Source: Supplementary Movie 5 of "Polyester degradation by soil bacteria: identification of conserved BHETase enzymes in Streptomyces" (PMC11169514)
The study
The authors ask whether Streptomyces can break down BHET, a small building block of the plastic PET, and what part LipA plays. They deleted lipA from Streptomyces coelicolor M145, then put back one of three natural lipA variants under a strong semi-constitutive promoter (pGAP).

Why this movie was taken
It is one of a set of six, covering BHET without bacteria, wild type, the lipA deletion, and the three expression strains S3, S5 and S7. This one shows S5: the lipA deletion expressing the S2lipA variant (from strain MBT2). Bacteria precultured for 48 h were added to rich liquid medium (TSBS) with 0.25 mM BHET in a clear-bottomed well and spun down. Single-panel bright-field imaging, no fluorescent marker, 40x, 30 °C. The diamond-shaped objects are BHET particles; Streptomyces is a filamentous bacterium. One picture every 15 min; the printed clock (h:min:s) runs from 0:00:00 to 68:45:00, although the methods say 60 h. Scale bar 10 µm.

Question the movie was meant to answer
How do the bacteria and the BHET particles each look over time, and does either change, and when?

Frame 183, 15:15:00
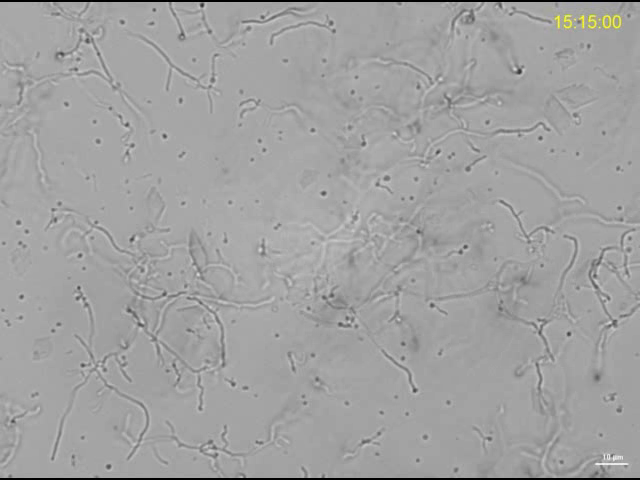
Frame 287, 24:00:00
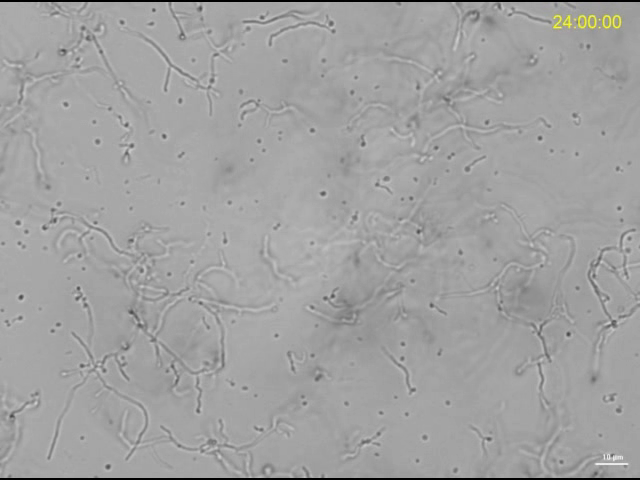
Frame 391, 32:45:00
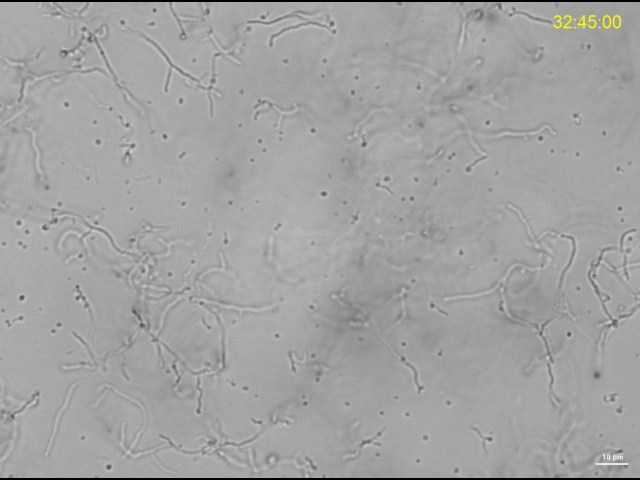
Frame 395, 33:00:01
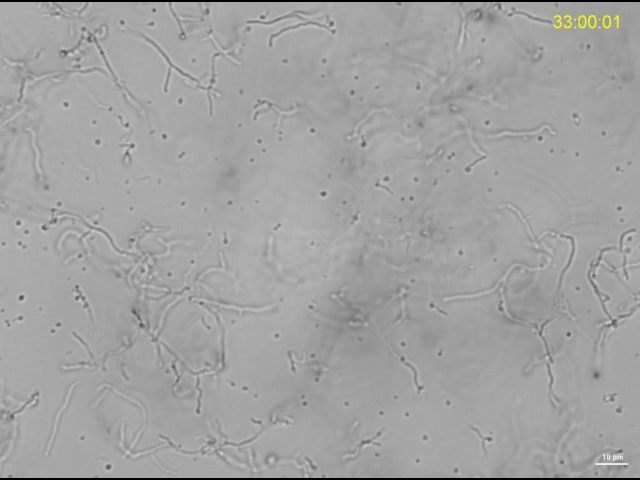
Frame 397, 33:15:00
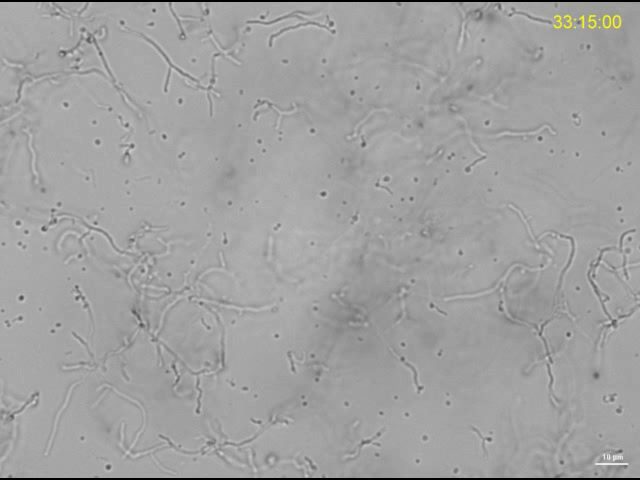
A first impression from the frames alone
One hypha abruptly becomes half pale thread and half dark filament, with a sharp boundary that lasts to later days. Seen: between 12:45 and 13:00 the tip draws back about 3 µm and the upper half turns thin and pale while the lower half stays thick and dark. The two-part appearance remains recognisable over many later hours, including after the filament shifts. Known: Streptomyces hyphae are divided by cross-walls, and membrane-damaged segments have been described in this species. Inference: one or more compartments lost turgor at once, with a septum protecting the distal part. It happens just as solid BHET is disappearing and growth is stopping, so product release, phage, autolysis or mechanical damage could each be involved. Only one clear case is seen.

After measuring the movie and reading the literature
One compartment of a bacterial filament suddenly empties
Within one 15-minute interval a roughly 10-micrometre stretch of a Streptomyces filament goes pale and its tip is pulled back about 3 micrometres while the stretch beyond a sharp border stays dark; similar sudden palings, 8 in all, appear in 4 of 5 movies with bacteria, including wild type and the lipA deletion, which fits the already described lysis of single compartments.

The tests that would prove emptying - a membrane dye, a septum dye and a focus stack - cannot be run on these movies, so the broken membrane and the cross-wall are inferred.

What is seen is clear. Between 12:45 and 13:00 the upper ~10 um of one filament becomes a faint thin thread, while the part beyond a sharp border stays dark. Contrast falls about five-fold above the border and does not recover; below it is unchanged or sharper. The tip jumps back ~3 um. The traced filament loses 9-11% of its length, all above the bend in the surviving part. More than a hundred fixed beads keep their contrast and frame drift is at most half a pixel. An emptied, previously stretched tube would look and recoil like this.

One test weakened my case. Hyphae that merely lift out of focus lose as much total modulation as this one, so that number does not exclude tilt. What speaks against tilt is the narrow thread without a wide double contour, the abrupt border and the recoil. On the same grounds I withdrew four other S5 candidates (frames 195, 207, 367, 623).

I keep 8 sudden palings in 4 of 5 movies with bacteria: four in S5 (frames 93, 137, 155, 183), two in wild type (frame 39), one in the lipA deletion (frame 95) and one in S3 (frame 203). A sharp border with a dark survivor is seen in 3 of the 8. S5 137 and the side branch at 183 are weaker. S7 is ambiguous; the no-bacteria movie gives no detections. Shortening in other events, from rough traces, is 5 of 6 shorter and 1 unchanged.

Palings in wild type and in the deletion, beside intact crystals, show that neither S2LipA nor crystal loss is required. Whether either changes the rate is untested. Ampicillin in the medium, ageing, strain and phage remain possible triggers. The surviving half did not resume growth, so its viability is unknown.

The source paper neither describes nor plots the event; Fig. 5 follows crystals every 5 h. PMC5680176 already reports spontaneous lysis confined to single compartments in S. venezuelae and abruptly shrunken S. coelicolor cells. The first reader's observation is real and the inference reasonable, but it is neither a single case nor a new phenomenon; a one-event shortening estimate is all that is added.

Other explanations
1. Pale half only tilted out of focus (about 8%): the profile sum does not exclude it. Evidence against at frame 155 is the narrow residual thread without a wide double contour, the sharp border, recoil and length loss, and stable beads. It does explain S5 195 and 207 and the wild-type whole-frame jump at frame 97.
2. Compression, splice or drift artefact (<2%): change lasts hundreds of frames; drift <=0.5 px; no detections without bacteria.
3. Mechanical strain or snap-back: about 5% as sole cause, since it does not explain contrast loss up to a sharp border; about 30% as trigger. PMC5680176 proposes growth plus torsional constraint.
4. S2LipA or BHET product as trigger (about 5%): similar palings in the lipA deletion beside an intact crystal (frame 95) and in wild type at 9:30, before the ~25 h and ~23 h crystal loss the paper gives. This argues against necessity; it does not test whether product release raises the rate.
5. Ampicillin 50 ug/ml in the medium, autolysis/programmed death, and phage: untested; all movies share the medium, so they cannot be separated.

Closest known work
PMC5680176 (opened) is nearest: in wild-type S. venezuelae lytic events were 'always limited to relatively small compartments', with a cross-wall stopping the spread; branch-containing segments lysed as a unit under lysozyme; the ftsZ mutant went phase dark to phase pale within one 5 min interval under lysozyme; S. coelicolor cells that 'appeared to have shrunk abruptly' are ascribed to membrane fracture or other lysis. Same: sudden, compartment-limited, shrinkage. Different: mostly another species, membrane dye or phase contrast in microfluidics, survivors grew on, no axial shortening figure in the passages read. Left as new: one label-free shortening estimate.
PMC4990651 (opened): alternating permeable and intact segments in S. coelicolor hyphae, ~1 um long, not ~10 um.
PMC4909990 (opened): cytosol-impermeable cross-membranes and cross-walls.
PMC8748795 (opened): frequent lysis in the sepX mutant lacking cross-walls.
PMC10117723 (not opened; search result only): phage containment.

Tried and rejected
S5 frames 195, 207, 367 and 623 as further collapses: withdrawn; the first two show double contours typical of defocus, the others look alike.
Loss of total modulation as a focus test: rejected as non-specific. The 'blank floor' path in a check was not blank (it crosses hyphae) and is not used.
'Only one case': rejected.
Link to crystal loss as a requirement: rejected.
Raw detector counts as strain rates: rejected; moving crystals, swinging hyphae and focus jumps dominate many hits.
S7 frame 71: ambiguous; the hypha vanishes with almost no residue (modulation 91 -> 11), so it may have moved away.
Shift of border at frames 317-329 as a second collapse: not accepted, gradual.
Late fixed-point distal values: not used after about frame 319, the filament had moved.

